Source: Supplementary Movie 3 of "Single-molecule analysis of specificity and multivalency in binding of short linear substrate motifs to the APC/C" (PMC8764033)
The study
The authors tether purified proteins to passivated glass, add dye-labelled ligands, and use TIRF microscopy to see individual binding events and measure how long each lasts. The APC/C is a ubiquitin ligase that marks mitotic proteins for destruction; it works with an activator subunit, Cdc20 or Cdh1.

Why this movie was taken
It belongs to a set comparing one peptide over different tethered proteins. Here the glass carries budding yeast APC/C without any activator (APC/C apo), held by anti-GFP antibody through a GFP tag on its Apc1 subunit. The ligand is the D box peptide of the yeast protein Hsl1, labelled with Cy5. There are no cells. The single greyscale panel is 300 x 300 pixels; a bright spot is Cy5 signal held near the glass, either on the tethered protein or stuck to the surface. The movie has 100 frames. The movie description gives a 32 ms interval and 10 fps, but the figure legend says 100 ms, so the real time is uncertain. No clock or scale bar is shown.

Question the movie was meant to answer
Does the Hsl1 D box peptide bind APC/C that has no activator, and if so, how often and for how long?

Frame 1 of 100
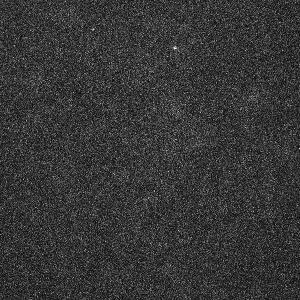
The APC/C ends mitosis by attaching ubiquitin to proteins such as cyclins and securin, and it finds them through short motifs like the D box. In the yeast APC/C bound to Cdh1 and Hsl1, the D box of Hsl1 bridges two surfaces: the WD40 propeller of the activator and the core subunit Apc10, called Doc1 in yeast (PMC11473103). Here yeast APC/C hangs from the glass by its GFP-tagged Apc1 with no activator, so the Hsl1 D box peptide is offered only the Doc1 half of its site. The experiment asks whether that half can hold the peptide at all. A peptide that docks should stay put long enough to register as a Cy5 spot, while free peptides move too fast and blur into the background.

At the start almost no peptide is held near the surface. One Cy5 spot stands out clearly and a second is much weaker; a lone bright speck at the field edge is too sharp to be the light of one dye and is probably camera noise. The remaining grain is probably free peptide plus noise. The tethered APC/C is itself unseen in this channel, so empty complexes cannot be counted, and one frame cannot tell docking on APC/C from peptide stuck to glass. How long these spots last, and whether sites are revisited, will help distinguish them.

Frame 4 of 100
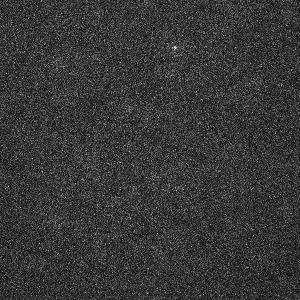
One labelled molecule stays fixed while the rest of the peptide passes through without being held. The strong Cy5 spot keeps its place in all four frames, so it has lasted at least three frame intervals, about 0.1 s or 0.3 s depending on which stated interval is right. The weaker spot and the possible one at the field edge are both gone by the second frame, and a faint candidate elsewhere shows up only in the third.

Such one-frame signals could be very brief contacts with APC/C or glass, or just noise. The faint hazy patches that differ in every frame are probably free peptide diffusing through the illuminated layer. No new lasting spot appears, as expected if Doc1 alone holds the D box poorly, though the interval is too short to give a rate. The persistent spot need not be a docked D box: peptide stuck to the glass would look the same, and its eventual loss could be either release or Cy5 bleaching.

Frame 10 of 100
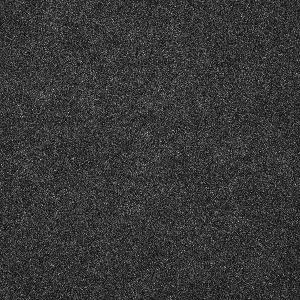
The one held peptide is lost in this interval, and no clear new one replaces it. The Cy5 spot stays at its site through frame 8 and is absent in frames 9 and 10, so it was visible for eight frames, roughly 0.25 s or 0.8 s depending on the true interval. That is a minimum, because the peptide was already there when recording began. The signal is weaker in frames 7 and 8. If a single dye left or bleached partway through frame 8, that last frame would be dim, while the dip in frame 7 is probably photon noise or a dye fluctuation.

The loss fits a D box slipping off Doc1, but a bleached dye or peptide leaving bare glass would look the same. With no clear new arrivals so far, the activator-free complex seems to capture this peptide rarely, though without a count of tethered APC/C that remains tentative. A return to the same site would hint at blinking or rebinding.

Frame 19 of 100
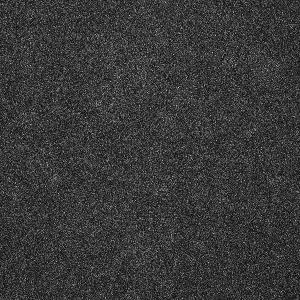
Peptides are caught only briefly, and the surface is empty again by frame 19. A weak Cy5 spot shows in frame 16 alone. A much stronger one, elsewhere in the field, appears in frame 17 and is still there in frame 18, so that molecule was seen in two frames, about 0.06 s or 0.2 s depending on the true interval. While it is held, another peptide is caught far away in frame 18 alone. The strong, compact signal of frame 17 means that this peptide was held still for much of the exposure; the weak one of frame 16 was perhaps held for only part of it.

Such short stays are what one would expect if Doc1 alone touches the D box without the activator to lock it in, but passing contacts with bare glass would look the same. Bleaching is a less likely ending here, since the earlier molecule kept emitting for eight frames, though single dyes vary. With so few arrivals, capture still looks rare, and these brief stays suggest that the earlier long one may be atypical, perhaps peptide stuck to glass.

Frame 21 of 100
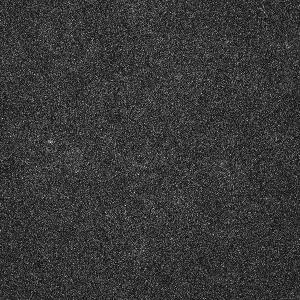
A single peptide may just have been caught. A small, weak Cy5 spot appears in frame 21 at a place that was empty in frames 19 and 20, while nothing else on the surface holds a label. It spreads over a few neighbouring pixels, as light from one dye should, so it is a better candidate than the isolated bright pixels of camera noise. Its weakness could mean the peptide landed partway through the exposure or left before it ended. A free peptide that happened to slow near the glass is also possible.

If the spot persists, it is a real stay. If it is gone in the next frame, it joins the other brief contacts, which Doc1 alone or bare glass could equally produce. Even counting it, arrivals remain few, so the picture of rare capture without activator stands.

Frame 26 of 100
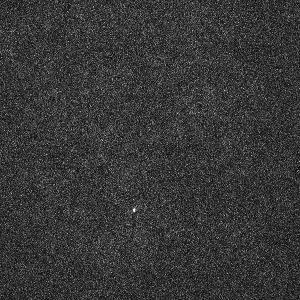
A new peptide is caught in frame 26, after four frames in which the surface held none clearly. Its Cy5 spot is strong and compact, at a place that was empty in frame 25, so this molecule was probably immobilised for much of the exposure. It is a more convincing capture than the weak spot of frame 21, which was gone by frame 22 and so joins the one-frame contacts, or was a free peptide slowing near the glass.

Diffuse hazes in frames 24 and 25 lie not far from the new landing site. They are probably free peptide passing through the illuminated layer, and nothing shows that one of those molecules is the one now held. Peptide therefore keeps reaching the surface but is seldom retained, as expected if Doc1 offers only a weak hold. Whether this arrival sits on APC/C or on glass is still open, and its duration is not yet known.

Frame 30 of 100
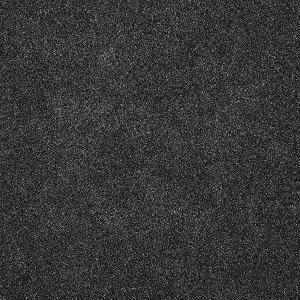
The held peptide is lost after a stay of four frames, and no other peptide is clearly caught meanwhile. Its Cy5 spot keeps its place from frame 26 through 29 and is gone in frame 30, so it lasted roughly 0.13 s or 0.4 s depending on the true interval. This is the longest stay so far with both its start and end recorded. The signal stays strong until it vanishes between frames without fading, as expected for one dye that leaves or bleaches in a single step.

This stay weakens my earlier suggestion that the first, eight-frame spot was atypical, since a second molecule has now been held for several frames. The spread of durations could come from random release at a single weak Doc1 site, or from a mixture of APC/C contacts and sticking to glass; so few events cannot separate these. The surface is again clear of held peptide, so capture without activator remains rare.

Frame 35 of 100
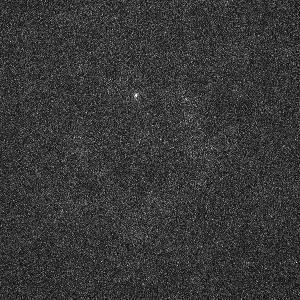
A new peptide is caught, after about four frames in which the surface held none clearly. Its strong, compact Cy5 spot in frame 35 sits exactly where frame 34 has a faint one and frame 33 nothing. This is what a single dye gives when its peptide lands near the end of one exposure and stays through most of the next, although a brief first touch followed by a firmer hold is possible. The match in position makes the faint signal more believable than the isolated one-frame candidates seen earlier.

A second, much weaker signal appears in frame 35 alone, beside a diffuse haze that is probably free peptide, so it may be only a fleeting contact or noise.

Arrivals thus continue at a low rate, still compatible with either weak docking on Doc1 or occasional sticking to glass. How long the new molecule remains will add another duration to a very small sample.

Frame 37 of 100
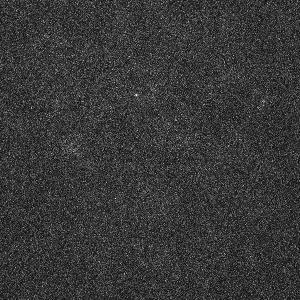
The peptide caught around frame 34 is still held, so this is a real stay and not a passing touch. Its Cy5 spot keeps its place through frames 36 and 37 and has now been visible in four frames, counting the faint first one, or about 0.13 s or 0.4 s depending on the true interval. That already matches the frame 26 to 29 stay, and this one has not clearly ended.

The signal is weaker in frames 36 and 37 than in frame 35. One dye cannot half-bleach, so photon noise, brief Cy5 dark periods or motion of the tethered complex are likelier causes; a quick release and rebinding within frame 36 cannot be excluded. In frame 37 the peptide may also have left before the exposure ended.

The weak second signal of frame 35 is gone, so it remains a fleeting contact or noise. Fresh hazes in frame 37, probably free peptide, show no firm capture. Several-frame stays are thus recurring, but Doc1 docking and sticking to glass remain indistinguishable.

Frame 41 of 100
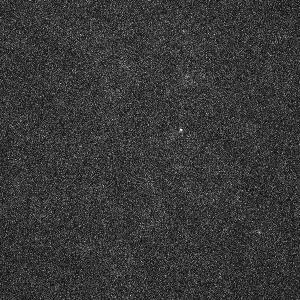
Peptide turnover picks up here: one long-held molecule is lost and two others are caught. The peptide from frame 34 is bright again in frames 38 and 39, faint in frame 40 and gone in 41. It was thus seen in seven frames, about 0.2 s or 0.7 s depending on the true interval, now the longest stay with both ends recorded. Its recovery makes departure in frame 37 unlikely and favours a fluctuation of the dye or complex, or photon noise. The faint last frame fits release or bleaching partway through that exposure.

A second peptide appears strongly in frame 40 and only faintly at the same site in 41, so it may already be leaving. A third is held strongly in frame 41 where frame 40 already shows a trace, so it probably landed near the end of that exposure. A different weak signal in frame 40 alone looks like a passing contact or free peptide.

Two captures so close in time could be chance clustering. Stays still vary widely, and weak Doc1 docking remains inseparable from sticking to glass.

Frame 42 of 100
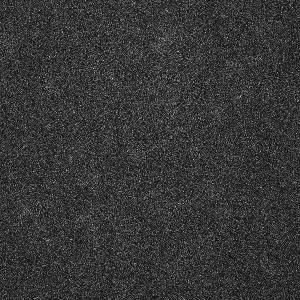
Both peptides caught in the recent burst are now lost, leaving no clearly held peptide. The molecule held strongly in frame 41 leaves only a trace barely above background at its site in frame 42. With the similar trace in frame 40, its real stay was probably between one and two exposures, roughly 0.03 to 0.06 s or 0.1 to 0.2 s depending on the true interval. The peptide that landed in frame 40 is gone too; its weaker signal in frame 41 fits departure or bleaching partway through that exposure, after a stay of no more than about two frames.

Release is the likelier ending for both, because other Cy5 molecules here emitted for seven or eight frames, though a single dye can bleach early. The burst therefore left no lasting occupancy and still looks like chance clustering. Short stays now outnumber long ones, as expected if Doc1 alone grips the D box weakly, but brief contacts with glass would give the same pattern.

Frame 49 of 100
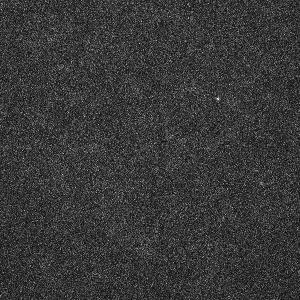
A new peptide is caught in frame 48 and still held in frame 49, after another peptide has come and gone. The earlier one gives a compact Cy5 spot near the field edge in frame 45 alone, with nothing at its site in frames 44 or 46, so its stay was about one exposure or less, roughly 0.03 s or 0.1 s depending on the true interval. The later one appears at a site without a clear spot in frame 47 and keeps its place at nearly constant strength through frames 48 and 49.

Separate faint signals in frames 48 and 49 could be fleeting contacts, free peptide or noise. No clear capture is seen in frames 42 to 44, so the burst around frames 40 and 41 did not mark a lasting rise in binding. Doc1 may be catching peptide occasionally and releasing it quickly, but sticking to glass remains equally possible without a matched surface lacking APC/C.

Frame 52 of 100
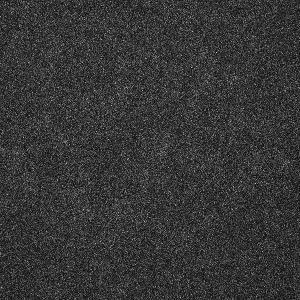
Two short stays follow one another and both end, leaving no peptide clearly held by frame 52. The peptide caught in frame 48 is gone in frame 50, so it was seen in just two frames, about 0.06 s or 0.2 s depending on the true interval. Another, probably a different molecule given the distance, is caught at the far field edge in frame 50, keeps its place in frame 51 and is gone in 52, also two frames. A weak signal elsewhere in frame 50 alone remains a fleeting contact or noise.

About halfway through the movie, roughly ten clear captures have been seen, and none lasted beyond eight frames. Other molecules emitted for longer than these two, so release is likelier than bleaching here. Rare, quickly reversed capture is what Doc1 would probably give without an activator's WD40 domain completing the D box site, but glass contacts could account for some or all of it.

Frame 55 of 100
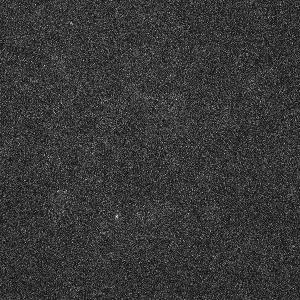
A new peptide is probably caught in frame 55, after three frames in which the surface held none clearly. Its compact Cy5 spot spans a few neighbouring pixels at a site empty in frame 54, as expected for one dye held still, but it is only moderately strong. The peptide may therefore have landed partway through the exposure or left before it ended, and the next frame should show whether this is a real stay.

A weaker, small signal far from it in frame 55, and another elsewhere in frame 53 that is gone by 54, are at best fleeting contacts. A diffuse haze in frame 55 is probably free peptide passing through the illuminated layer. Peptide thus still reaches the surface, so the empty frames more likely reflect poor retention than a lack of ligand. That fits a weak hold by Doc1 alone, though bare glass could catch a peptide this rarely too.

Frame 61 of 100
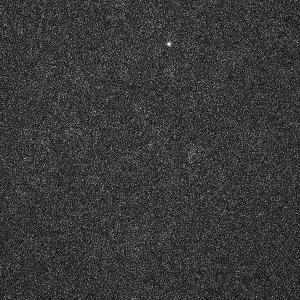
The peptide caught in frame 55 proves to be a real stay but is soon lost, and after two frames with nothing clearly held another is caught in frame 61. The first molecule's Cy5 spot keeps its place through frame 56, is faint in frame 57 and gone in 58, so it was seen in three frames, about 0.1 s or 0.3 s depending on the true interval. The faint last frame fits release, or less likely bleaching, partway through that exposure.

A weak signal in frame 58 lies near that site but clearly offset, so it is not the same complex still holding its peptide. It could be the released peptide touching down again, a different peptide's fleeting contact, or noise.

The new spot in frame 61 is strong and compact where frame 60 had nothing, so this peptide was probably held for most of the exposure. Captures remain rare and at scattered sites, with no clear sign of one complex being revisited, which neither supports nor excludes weak docking on Doc1.

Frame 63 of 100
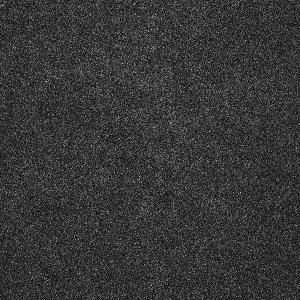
The peptide caught in frame 61 is soon lost, leaving no peptide clearly held by frame 63. Its Cy5 spot is weaker but at the same site in frame 62 and gone in 63, so it was seen in two frames, about 0.06 s or 0.2 s depending on the true interval. The dimmer last frame fits release partway through that exposure, with early bleaching less likely. Far from it, a second compact spot of nearly the same reduced strength appears in frame 62 alone, so another peptide was probably held there for part of one exposure.

Of roughly twelve clear captures so far, about eight lasted no more than two frames. Typical stays are thus close to the frame interval, and still shorter contacts would be dimmed or missed, so some of the weaker one-frame signals may be real and the visible count may understate how often peptide touches down. Fast release is what a D box gripped by Doc1 alone would probably show, but glass contacts remain an equal alternative.

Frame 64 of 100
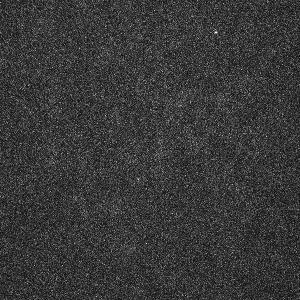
A new peptide is caught in frame 64, one frame after the surface held none clearly. Its Cy5 spot is strong and compact at a site that was empty in frame 63, so the molecule was probably immobilised for a good part of this exposure. It lies far from the weak signal that also appears in frame 64. That one is small and much fainter, and could be a peptide touching down for only part of the exposure, a free peptide slowing near the glass, or noise.

This brings the clear captures to roughly thirteen in 64 frames, about one every five frames across the whole field, so peptide keeps being captured at a low rate rather than filling up or exhausting its sites. That is expected if each contact is brief and leaves the site free again, whether the site is Doc1 on activator-free APC/C or bare glass. How long this molecule stays is not yet known.

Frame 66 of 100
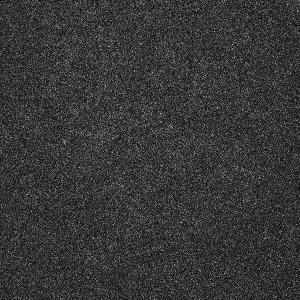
The peptide caught in frame 64 is quickly lost, leaving none clearly held by frame 66. Its Cy5 spot is strong in frame 64, weaker in frame 65 within about a pixel of the same site, and gone in 66, so it was seen in at most two frames, about 0.06 s or 0.2 s depending on the true interval. A molecule leaving partway through frame 65 would give this weaker signal. Release remains likelier than bleaching.

The weak signal of frame 64 is gone by 65. A different weak one in frame 66 lies where still fainter signals showed in frames 33, 52 and 56. That could be one complex or sticky spot touched repeatedly and very briefly, or a faint fixed emitter or camera defect whose signal fluctuates.

About nine of thirteen clear captures have now lasted no more than two frames. Short stays therefore dominate, as expected if Doc1 barely holds the D box without an activator, though glass contacts could look the same.

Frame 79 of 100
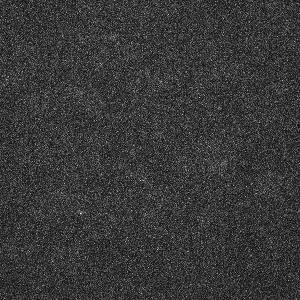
Peptide keeps being caught singly and let go. One Cy5 spot is faint in frame 67, strong in 68 and 69 and gone in 70, so this molecule was seen in three frames, about 0.1 s or 0.3 s depending on the true interval; the faint start fits a landing partway through frame 67. A second, far from it, is held in frames 70 and 71 and gone in 72. A third is caught in frame 76, weaker at the same site in 77 and gone in 78. These last two stays were each about 0.06 s or 0.2 s. Frames 72 to 75 show no clear capture. A weaker compact spot in frame 79, at a site without a clear spot in frame 78, may be another brief contact.

That makes about sixteen clear captures, still roughly one every five frames. The sites are neither filling nor visibly running out, and none of these captures falls on the site of an earlier one. Weak, quickly reversed docking on Doc1 would look like this, but so would scattered contacts with glass.

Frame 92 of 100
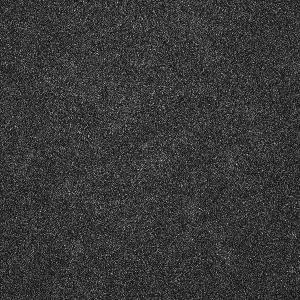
Peptide is still being caught one molecule at a time and quickly lost. The weak spot of frame 79 has gone by frame 80, so it was a one-frame contact at most. Similar weak spots, each seen in a single frame at its own site, follow in frames 81 and 83. A clearer capture begins in frame 85, sharpens at the same site in 86 and is gone in 87, so that molecule was seen in two frames, about 0.06 s or 0.2 s depending on the true interval. A further one-frame spot appears elsewhere in frame 87. Two weaker signals in frame 88, one near the field edge, could be short contacts or noise, and no peptide is clearly held in frames 89 to 92.

No stay here exceeds two frames, so long stays remain the exception among roughly seventeen clear captures and a handful of weaker one-frame contacts. Peptide is still touching the surface, but more of the contacts are now weak and brief, which in so small a sample may be chance. Doc1 alone probably could not hold the D box longer, but scattered contacts with glass would look the same.

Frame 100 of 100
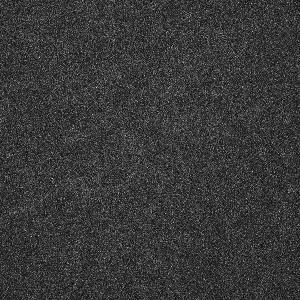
The surface ends the movie holding no peptide clearly. No compact signal in frames 93 to 100 is strong enough to count as a capture. Faint hazes, clearest in frame 99, are probably free peptide, so ligand likely still reaches the surface without being retained.

The last clear capture was in frames 85 and 86, and the last weaker contact that stood out was in frame 87. At the earlier rate of about one clear capture every five or six frames, a gap this long could still be chance, although it slightly weakens the view that the rate was steady.

Overall, roughly seventeen clear captures and about eight weaker one-frame contacts were seen across the field. Most of the clear ones lasted one to three frames, and none was seen for more than eight. The Hsl1 D box therefore has no frequent, lasting hold on activator-free APC/C here, as expected if Doc1 alone makes too few contacts. Whether any capture was true docking cannot be settled without a surface lacking APC/C, and the activator's contribution needs the matched APC/C with Cdc20 or Cdh1.

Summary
The APC/C recognises substrates through motifs such as the D box. In yeast APC/C bound to Cdh1 and Hsl1, the D box bridges the activator's WD40 propeller and Doc1 (Apc10) (PMC11473103). Here the activator is absent, so the Hsl1 peptide could meet only the Doc1 side. Over 100 frames (about 3 s at 32 ms or 10 s at 100 ms), peptide was held one or two molecules at a time, and in more than half of the frames no strong spot was present.

One molecule, already held in frame 1, lasted through frame 8 (at least 0.25 or 0.8 s). Later stays included frames 26 to 29 and 34 to 40, the latter about 0.2 or 0.7 s. The other clear captures lasted one to three frames. Across every frame there were roughly seventeen clear captures at scattered sites, the last in frames 85 and 86, plus about eight weaker one-frame contacts, the last in frame 87. Occupancy never built up, probably because each peptide left quickly and captures were rare. Some losses could be Cy5 bleaching, and some or all captures could be peptide sticking to glass.

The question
The movie answers this largely in the negative. The Hsl1 D box showed no frequent or lasting hold on activator-free APC/C: about one clear capture every six frames across the field, mostly for one to three frames, with a maximum of eight seen. Frames 1 to 8, 26 to 29 and 34 to 40 show the longest stays; frames 42, 63 and 100 show no clear occupancy.

The companion movies support this. The same peptide over the Cdh1 WD40 domain gives about 60 spots in every frame, and over APC/C with Cdh1 about 200; the APC/C with Cdc20 field is also crowded. Here a frame holds on average fewer than one. The D box mutant peptide over Cdh1 WD40, where specific binding should be lost, still gives about thirty sites with brief contacts in its 100 frames, mostly one to a few frames long, beside a few spots that stay lit or reappear for much of the movie. The rare contacts seen here, about twenty-two at a similar cut-off, thus look no more frequent per frame than that background, so none need be docking on Doc1. This comparison is not exact, because tether density and peptide concentration are not stated with the movies and the frame intervals differ. APC/C is not seen in this channel. A true rate per complex and a duration in seconds still need complex counts and a settled frame interval.

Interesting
First, the two halves of the site look very unequal. Over the WD40 domain alone, about three in four spots are still present one 100 ms frame later. Over APC/C with Cdh1, about four in five are still present after one 5 s frame. Here, where only Doc1 is offered, about half survive one frame of 32 or 100 ms, and far fewer spots appear. This suggests that the WD40 domain captures the D box and Doc1 greatly prolongs the hold once the activator is in place, while Doc1 alone hardly holds it. Confidence is moderate. Equal tether density and peptide concentration, and APC/C with Cdh1 but lacking Doc1, would test it.

Second, stays varied from about one frame to seven or eight. This could mean a few Doc1 dockings among many glass contacts, or one loosely random release process; the mutant movie also has occasional stays of several frames. Confidence in two classes is low. Many more dwell times, the mutant peptide on this same surface and bare antibody-coated glass would separate these.

Third, no clear capture fell on the site of another, whereas in the WD40 movie many sites are revisited. One place does carry a faint excess through the movie, brightest in frames 33, 66 and 98; it could be very brief repeated contacts, a faint fixed emitter or a camera defect. Captures may be spread over many complexes, or be random glass contacts. Confidence is high for the lack of clear revisits, low for its meaning. Mapping Apc1-GFP and testing whether Cy5 captures coincide with it beyond chance would tell.

